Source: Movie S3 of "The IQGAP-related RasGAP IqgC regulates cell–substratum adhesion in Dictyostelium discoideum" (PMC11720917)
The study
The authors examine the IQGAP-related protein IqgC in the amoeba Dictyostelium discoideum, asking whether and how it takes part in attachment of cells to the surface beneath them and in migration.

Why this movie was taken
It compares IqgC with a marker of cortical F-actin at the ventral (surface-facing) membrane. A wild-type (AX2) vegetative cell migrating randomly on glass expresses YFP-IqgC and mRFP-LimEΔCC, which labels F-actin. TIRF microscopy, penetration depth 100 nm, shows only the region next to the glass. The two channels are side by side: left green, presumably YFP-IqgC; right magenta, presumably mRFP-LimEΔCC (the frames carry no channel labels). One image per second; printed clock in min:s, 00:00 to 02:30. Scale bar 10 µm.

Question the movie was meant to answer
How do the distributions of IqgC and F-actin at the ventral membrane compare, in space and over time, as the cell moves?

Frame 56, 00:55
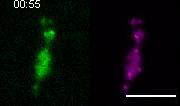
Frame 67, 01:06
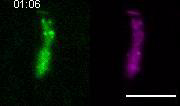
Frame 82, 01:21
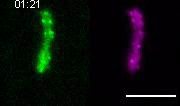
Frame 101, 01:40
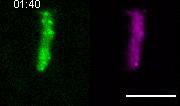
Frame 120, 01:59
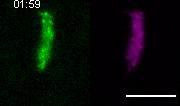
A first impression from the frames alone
The two first touchdown puncta prefigure the positions of two long-lived IqgC spots. Frames: the new contact first appears at 00:47-00:52 as two faint puncta about 1.4 µm apart, carrying both LimE and IqgC. The IqgC pair stays at these two positions on the glass as the membrane between and behind settles. One member is traceable to about 02:08. The other stays almost fixed until about 02:18, then slides about 0.5 µm as the front withdraws. The actin that marked the landing disperses early. Inference: a brief actin-bearing touchdown, perhaps a filopodium tip or actin-dot contact, may choose where an IqgC assembly is built, so actin and IqgC would be linked in sequence even though they do not colocalize later. A static colocalization score would miss this. Alternative: the first points are simply where the membrane came closest to the glass, and that topography persisted.

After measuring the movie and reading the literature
First touchdown points become lasting adhesion spots
At three of three landing points in one crawling amoeba, actin and the adhesion protein IqgC touched down together and IqgC built up to a lasting spot there some seconds after the actin, but most other IqgC spots in the same cell (15 of 18) formed without any such landing.

What cannot be settled comes first. There is one cell with LimE, three landing points, no membrane marker, and no PaxB or talin together with LimE. Cause and mechanism are untested.

What is seen is this. As the front of the amoeba reaches the glass, two isolated points 1.4 µm apart touch down, carrying both the actin marker LimE and IqgC. Their first traces are a few seconds earlier than the first reader stated. IqgC spots remain at these positions for more than a minute, the left to about 02:10 and the right to the end with a late slide. The observation is confirmed with two corrections. IqgC is already there at landing, so the points are the newborn IqgC spots and not a mark laid before them. The actin does not vanish: its contrast falls from 0.7-0.8 to 0.2 as neighbouring membrane brightens, but its level stays.

IqgC reaches half its plateau 9, 15 and 16 s after LimE at the pair and at a third landing, 3 of 3, while membrane settling just behind shows no lag. The direction held in all 12 settings. Its specificity is weaker. The point midway between the pair also lags by 9 s, and at a 30% threshold the spots do not differ from the rest of the landing band. The IqgC/LimE ratio rises more at all three spots than around them. Persistent closeness to glass alone should keep LimE contrast as well, so it is an unlikely full account, though it may explain the first seconds.

The pattern is not how most IqgC spots arise. Of 18 new IqgC tracks, 15 began inside existing contact without a landing, and LimE before them was near chance. Ordinary LimE dots do not predict later IqgC.

Elsewhere, landing points keep their position above chance in S1, with mixed results in S2, too few cases in S4 and paxB-null S5, and none in iqgC-null S9.

The source paper says IqgC and LimE do not colocalize, with PaxB leading IqgC by 4 s. I found no landing phase in the passages read; Fig. S2 could not be displayed. The nearest opened result is PaxB overlapping actin at the Dictyostelium leading edge; fibroblast filopodia contacts direct later adhesions, and actin precedes adhesion proteins in ventral waves. What remains new is a three-landing example for IqgC: a modest qualification of the no-colocalization statement and a new case of a known kind.

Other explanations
(1) Actin-rich front arrives and IqgC fills in later throughout, with spot positions set by something else: 25% as the full account, and part of the best explanation too. For: band-wide lag of 4-7 s, midpoint lag of 9 s, 30% threshold. Against: larger ratio rise at 3 of 3 spots than their rings.
(2) Membrane height alone (first points stay closest to glass): 10%. For: equal contrasts at 44-56 s; no membrane marker; paxB-null landings not shown to differ. Against: fixed height should keep LimE contrast, which falls to 0.2 while IqgC stays near 0.5.
(3) Any LimE dot seeds IqgC: under 3%. At 80 LimE dots IqgC percentile is 0.70 at lag 0, 0.55-0.56 at +10 to +30 s and 0.53-0.54 at -20 and -10 s; LimE before 15 in-contact IqgC births 0.50-0.58.
(4) Codec, display or wrong channel identity: 2-3%. Channel offset about 0.3 px; zero-clipped magenta would delay LimE, opposite to the lag; MOESM4 fits S2. Magenta is chroma-compressed, so detail finer than about 3 px is unreliable.

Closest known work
Nearest: PMC10983970 (opened, passages): Dictyostelium PaxB foci colocalize with Lifeact actin in dynamic leading-edge structures and are lost in latrunculin. Same organism and adhesion class; no IqgC and no landing sequence in passages read.
PMC4167701 (opened): fibroblast filopodia make first contacts and these often direct later adhesion positions; same positional idea, integrin cells.
PMC3206032 (opened): actin precedes paxillin, vinculin, talin and integrin in ventral waves of mammalian cells.
PMC9197732 (opened): review; talin A first at nascent foci and attached filopodia ends, PaxB next; actin dots a distinct class.
PMC12340833 (opened): PaxB adhesion dynamics; no such sequence in passages read.
PMC11720917 (source, opened).
Left as new: only the IqgC/LimE example at three landings in one cell, against a published statement of no colocalization.

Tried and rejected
Actin dots as general seeds: rejected (80 dots; 15 in-contact births). Bleaching: rejected. First-detection order: not testable. Spot-specific lag: held at 50% of plateau, failed at 30%, mixed at 70%. Landing test in other movies: S1 positive, S2 mixed, S9 negative, S4 and S5 too few. Repeated frames: none seen. Strong claims dropped: that actin disperses, and that the puncta precede IqgC.

